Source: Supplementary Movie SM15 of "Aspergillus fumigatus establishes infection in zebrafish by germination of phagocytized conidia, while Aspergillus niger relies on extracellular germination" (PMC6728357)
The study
The authors inject spores (conidia) of two fungi, Aspergillus fumigatus and Aspergillus niger, into the hindbrain ventricle of living zebrafish embryos at about 28-30 hours post fertilization, and compare how the infections develop and how innate immune cells respond.

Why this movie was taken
It is one of several time-lapses following macrophage responses to A. niger. The fungus carries a red fluorescent protein. Macrophages are green, apparently in the Tg(mpeg1:EGFP) line, although the caption does not name the line. The usual dose was about 150 conidia; it is not stated separately for this movie. No morpholino or mutant fungus is mentioned. Single panel: confocal fluorescence over bright field, embryo anaesthetised and embedded in agarose, 20x objective. The printed clock runs from 07:00 to 19:30 (hours:minutes), matching the caption's hours post infection; 76 frames, so about 10 min apart. No scale bar is given.

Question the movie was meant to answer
How do macrophages and the injected A. niger behave and interact over these hours, and what becomes of the fungus?

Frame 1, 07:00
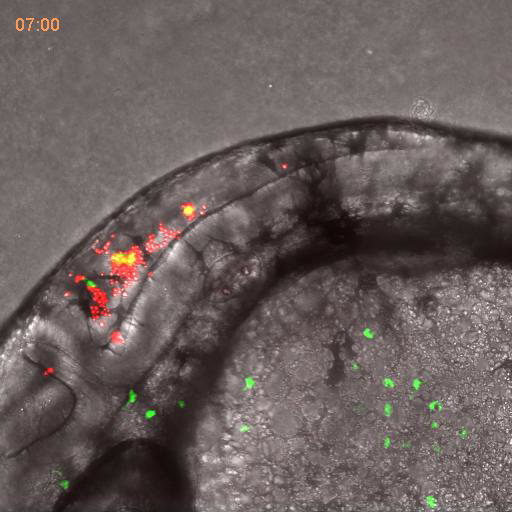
The innate immune system of a zebrafish embryo, roughly a day and a half old, is confronting fungal spores in the hindbrain ventricle, a fluid-filled space that normally holds few immune cells. Adaptive immunity has not yet developed, so defence rests on macrophages and neutrophils, and only macrophages are labelled here. At this age primitive macrophages are known to spread over the yolk and then enter the head; many labelled cells still lie on the yolk, with a few between it and the eye. The movie asks whether they reach A. niger, engulf it, and kill it or merely hold it, since a swelling conidium that germinates sends out a hypha too long for one phagocyte to contain.

At 7 hours the fungus is still at the spore stage: separate round conidia crowd the ventricle above the ear vesicle, and no hyphae are visible. A few lie apart, toward the midbrain and farther back along the hindbrain. Macrophages have already arrived, but only about three are evident against dozens of spores. Two overlap strongly with dense conidial clumps, suggesting phagocytosis, although overlap in a projected or thick optical view could also mean cells lying against spores. Another sits between clusters. Most conidia show no macrophage signal and are probably still free, or held by unlabelled neutrophils.

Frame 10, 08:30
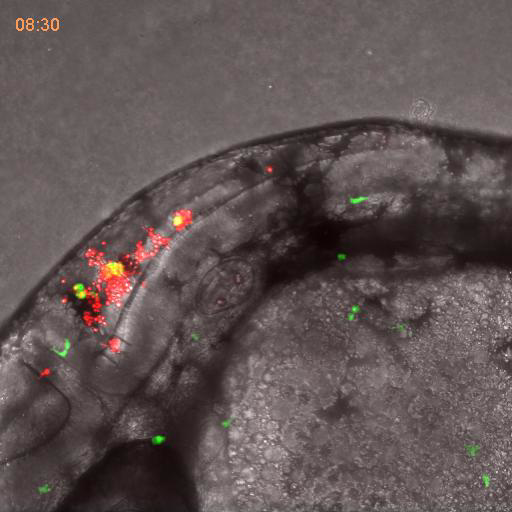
The macrophages already at the spores are holding and probably taking up conidia, but recruitment remains sparse. The cell that lay between clusters at 7 hours now looks loaded: from about 07:40 its EGFP increasingly overlaps the fungal signal, and by 08:30 it forms two rounded bodies with conidial signal inside green rims. That arrangement favours phagocytosis over mere contact, though the two bodies could be one lobed cell or two neighbours. The two macrophages in the dense clumps stay in place, and conidia around the rear one look more tightly gathered, perhaps pulled together by it.

Other macrophages are patrolling. One appears briefly among the outer spores at 07:30 and another at the front of the ventricle at 08:00, neither staying; an elongated cell ends near the midbrain. Labelled cells in view on the yolk fall from about 14 at 07:00 to about five at 08:20, while hardly any appear behind the ear. They may have left the field or focal plane, so this does not show migration to the infection. The conidia remain round and show no obvious clearance; at most one, behind the central clump, may bear a first short projection.

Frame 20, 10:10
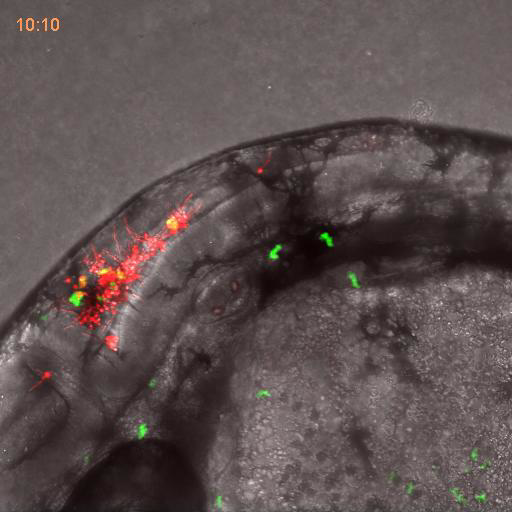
The fungus has switched from spores to invasive growth, and the few macrophages in the ventricle have not prevented it. The first germ tubes project at 08:40–08:50, from a conidium behind the central clump and from the isolated spores near the midbrain; several more follow by 09:00, and by 10:10 they bristle toward the ventricle roof. The lone conidium farther back germinates too, so crowding is not required. This near-synchrony probably reflects spores hydrating and swelling together, then directing secretory vesicles and wall synthesis to one growing tip.

As the tubes emerge, the central macrophage changes abruptly. Its compact overlap with conidia falls by more than 90% between 09:00 and 09:20, and EGFP then reappears as scattered patches among the germlings. The cell may have spread, moved, or been disrupted by outgrowth; death is not established. The front phagocyte extends a thin process toward the central clump at 09:20–09:30, then draws it back, while the rear one stays compact with hyphae projecting past it.

Macrophages begin to enter the head: two or three gathered at the yolk margin at 09:30 reach the tissue behind the ear by 10:00–10:10. Yolk macrophages colonize the embryo at this age without infection [PMC6451432], so attraction to the fungus is unproven.

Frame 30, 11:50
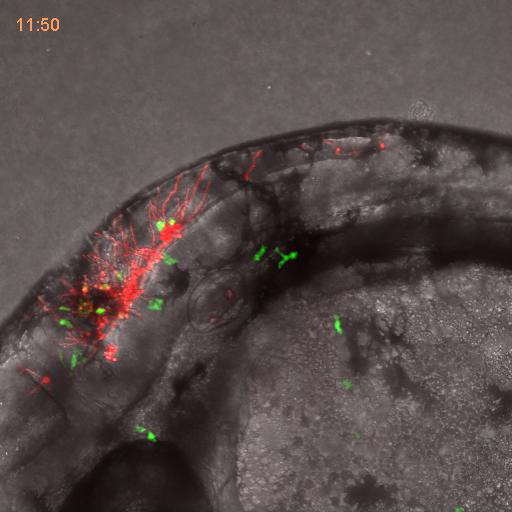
Hyphal extension now outpaces containment, but macrophages are arriving from two sides. Germ tubes at the rear clump have roughly doubled in length since 10:10, sweeping in near-parallel strands to the ventricle roof. Fluid probably offers these growing tips less resistance than packed neuroepithelium.

The macrophages that had reached the tissue behind the ear linger there until about 11:10. At 11:20 an elongated cell lies along the hindbrain, at 11:30 one sits among the rear hyphae, and at 11:40 rounded bodies lie against the rear conidia: probably one incoming cell, though ten-minute gaps leave its identity uncertain. Another elongated cell approaches from the eye side at 11:40 and is near the ventricle's front edge by 11:50, when two more lie between ear and ventricle. Germination may expose wall β-glucan and injure tissue, both plausible attractants, though neither is measured here.

The original rear phagocyte, steadily overlapping its conidia since 07:00, persists until 11:40 and is gone from that spot at 11:50, just as the newcomers settle beside it. It may have died, moved aside or released its cargo. The front macrophages remain separate bodies amid hyphae, but dark pigment there could hide fungus, so clearance is not established.

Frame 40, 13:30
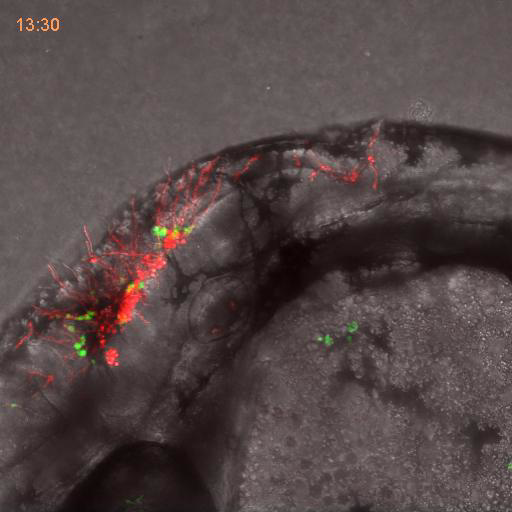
Macrophage recruitment peaks, then ebbs as the fungus breaches the tissue around it. Separate macrophage bodies in the ventricle rise from about three before 11:30 to about ten at 12:20–12:40, gathering on both flanks of the rear conidial clump and at the front, while cells near the ear disappear from view; some probably moved in. One body can be part of a cell, so this is not a strict cell count. They contact mainly the spore bases, leaving the hyphal tips free, and number about six to eight from 13:00.

The front macrophages, elongated at 12:20, are clusters of rounded bodies from 13:00. Rounding could reflect stress, attachment to fungus or crowding; death is not proven. A yolk macrophage, elongated at 13:20, looks beaded at 13:30, too brief a change to read as failure.

Fine filaments already project past the head's outer surface at 12:10, hyphae clearly do by 12:50, and the covering tissue becomes ragged, probably as wall-digesting growth and turgor force tips through and damaged epithelium loosens. Farther back, the isolated germlings extend quickly after 12:40, one reaching the dorsal surface, with no macrophage beside them.

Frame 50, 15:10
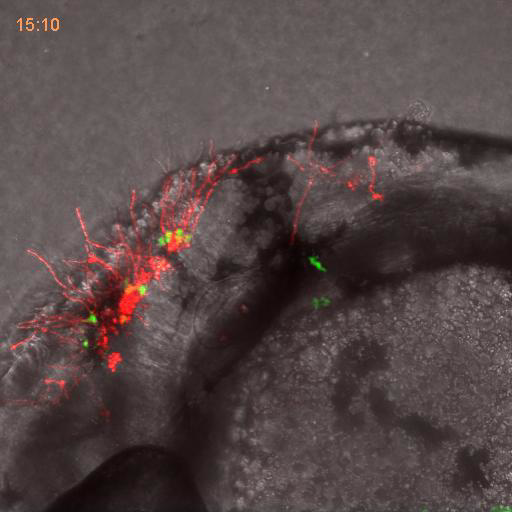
The host tissue is now breaking down around the fungus, yet at least some macrophages are alive and migrating. The yolk macrophage that looked beaded at 13:30 is one compact cell again by 13:40. After 14:20 it, or a close neighbour, crosses the yolk margin, bends into a crescent at 14:50 and lies beneath the hindbrain by 15:10, some way from the tip of a descending hypha. A second, fainter macrophage signal follows onto the yolk margin at 15:00–15:10. Whether these cells are following a fungal or damage signal, or wandering, is unclear.

In the ventricle, the front macrophages shrink to two small patches, through death, departure or movement out of focus. The rear ones stay rounded against the conidial bases, where partial overlap has increased, but hyphae still extend past them.

The isolated posterior germlings, still unattended, send one hypha through the dorsal surface and another deep toward the yolk. Brain and ear outlines blur and surface cells look rounded and loose, suggesting spreading tissue death, although some focal shift may contribute.

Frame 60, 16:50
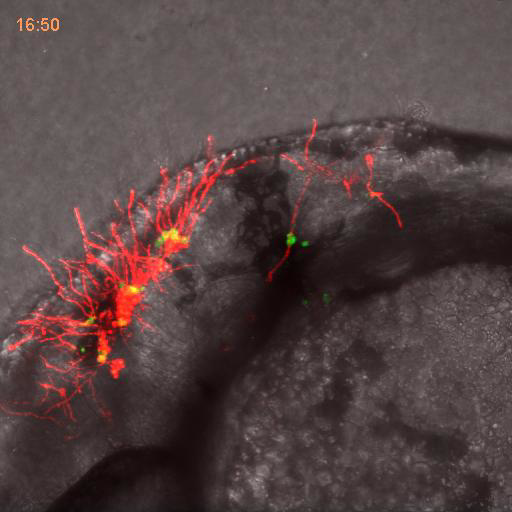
The fungus now grows mainly within the embryo, and a macrophage has reached the posterior germlings without stopping them. The cell beneath the hindbrain climbs at 15:30–15:40, throws a thin process onto the deep-running hypha at 15:50, and by 16:00–16:10 has rounded up on its shaft with a small separate body beside it. The path favours attraction over wandering, though one cell cannot prove it. The tip keeps extending toward the yolk beyond the macrophage, with short pauses but no sustained slowing; a phagocyte gripping the shaft probably leaves apical secretion and wall synthesis largely untouched.

At the front, one macrophage patch enlarges at 15:20–15:30 and then shrinks where it is. A second signal brightens separately at the lower end of the conidial column from 15:30 and becomes a compact body overlapping conidia by 16:10–16:20, so at least one cell there is probably alive and engulfing spores. The rear cells also overlap their conidia more, although brighter fungal signal exaggerates this.

Hyphae branch into a mesh near the midbrain and lengthen posteriorly, whereas tips outside the head barely advance, perhaps because agarose offers little food. The ear outline continues to dissolve.

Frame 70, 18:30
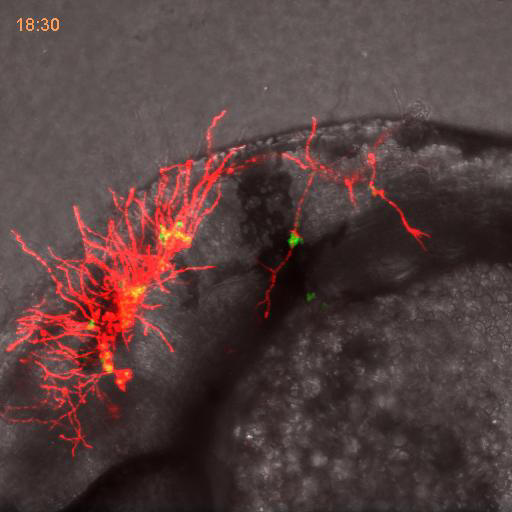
The fungus is changing from long exploratory hyphae into a branching mycelium. The hypha running toward the yolk keeps lengthening, forking beyond its macrophage at 17:30–17:50 and again near its tip by 18:10, while the farthest posterior germling splits into a small tuft by 18:00–18:30. Near the midbrain the mesh thickens. Each branch adds a new site of polarized secretion and wall synthesis, so biomass can rise even if single tips advance slowly. Hyphae from the central mass also push inward, away from the ventricle roof, probably into softened brain tissue. Outside the head, one hypha over the hindbrain now clearly lengthens while most of its neighbours stay still.

Macrophages hold position without containing any of this. The cell on the deep shaft stays put; from about 18:10 fungal signal bulges from its flank, possibly a side branch starting, and its small companion body closes against it by 18:30, through retraction or contact. The rear signal breaks into smaller patches among the hyphal bases, and a small front patch fades, from death or shape and focus changes. The cells at the yolk margin shift only slightly, and no new wave of labelled cells arrives.

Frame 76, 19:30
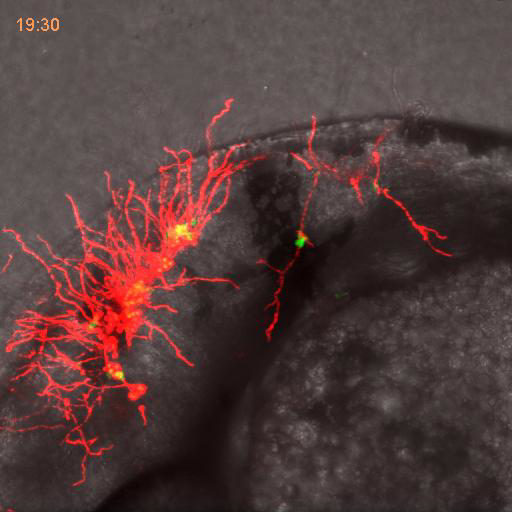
By the end of the movie, *A. niger* is still invading and the macrophages are reduced to a few isolated positions. Inward growth dominates: a hypha from the central mass extends toward the ear, the yolk-directed one keeps advancing, and the posterior tuft's forks lengthen deeper into the trunk. At the front conidial clump a short hypha points out from the edge by 18:50, and by 19:00 its spore body stands apart from the clump, which favours late germination of one spore there over a branch passing behind it.

The rear macrophage patches gather into one compact, strongly overlapping body by 19:20, so their earlier separation was probably reversible shape change or movement, not fragmentation. The central EGFP signal instead draws out to one side at 19:00–19:10 and then largely fades, through death, departure or loss of focus. The cell on the deep shaft stays put while the fungal bulge on its flank lengthens into a short side branch by 19:10–19:30. At the yolk margin, macrophage signal thins to a faint streak. Macrophages reached and probably engulfed some spores, but no clearance of the fungus is evident here.

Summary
The movie shows a race between phagocytosis and germination in a zebrafish embryo defended only by innate immunity. At 07:00 a few macrophages overlap clumps of round *A. niger* conidia; most spores show no macrophage signal. By 08:30 one macrophage appears loaded with spores. Germ tubes appear at 08:40–09:00 and bristle from the main mass at 10:10, after which polarized tip growth outruns the cells at the spore bases. Macrophages move from the yolk margin to behind the ear by 10:10 and others approach from the eye side; the ventricle holds about ten macrophage bodies at 12:20–12:40, then fewer. Hyphae breach the head surface from 12:10–12:50, and brain and ear outlines blur by 15:10. One macrophage leaves the yolk margin and grips a deep hypha at 15:50–16:10, yet the tip grows on past it. From 16:50 to 19:30 branching builds a mycelium that spreads inward, while labelled macrophages dwindle to a few positions. Containment probably fails because phagocytes can hold spores but cannot enclose hyphae or stop their distant tips.

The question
Partly answered. The fate of the fungus is clear: it germinates (08:40–09:00), breaches the head surface (12:10–12:50) and becomes a branching, invasive mycelium (16:50, 19:30), with no clearance evident. Macrophages arrive early, probably engulf some conidia (08:30), are joined by a modest number of others (11:20–12:40), and can reach hyphae without stopping them (15:50–19:30). Overlap in this view does not prove uptake, and the movie cannot show whether engulfed spores were killed, delayed or germinated from inside cells. Signal loss does not distinguish macrophage death from departure or defocus. How much macrophages slowed growth stays open: in the study's companion movie of a Pu.1 morphant, expected to lack most phagocytes, germ tubes are clear only at about 10:30–11:20, so nothing here suggests a delay by macrophages, but these are single embryos. Neutrophils are unlabelled here. In zebrafish larvae, macrophages do inhibit germination of *A. fumigatus* [PMC6091969] and partly control its hyphae [PMC10863406].

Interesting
1. One front conidial clump stays ungerminated while its neighbours grow, until a short hypha emerges at 18:50–19:00; a filament joining its edge from about 17:00 could be its own or a neighbour's. It carries little macrophage signal itself, so engulfment by labelled cells is an unlikely brake. Unlabelled neutrophils, another tissue niche or less viable spores may explain it. The delay is fairly clear, its cause unknown. Label neutrophils, add a spore viability reporter, and repeat with neutrophils depleted.

2. The deep hypha forms a side branch at the attached macrophage, bulging from about 18:10 and lengthening by 19:30. Contact might reposition polarized growth: neutrophils induce branching in *A. fumigatus*, but macrophages did so at the tip less than half as often and induced no lateral branches [PMC5261818]. Confidence is low: this is one event, and the hypha forked first away from the cell at 17:30–17:50. Compare branch positions with and without macrophages, imaging a fungal polarity marker.

3. Macrophages in view on the yolk fall from about 14 at 07:00 to five by 08:20, before clear germination, and to none or nearly none after 15:40. The early drop therefore cannot be blamed on hyphae or tissue death. A similar fall occurs in the companion macrophage movie, so dispersal into the embryo, normal at this age [PMC6451432], is likely, though the yolk also softens in focus. Photoconvert yolk macrophages, add a death reporter, and image deep z-stacks alongside mock-injected embryos.

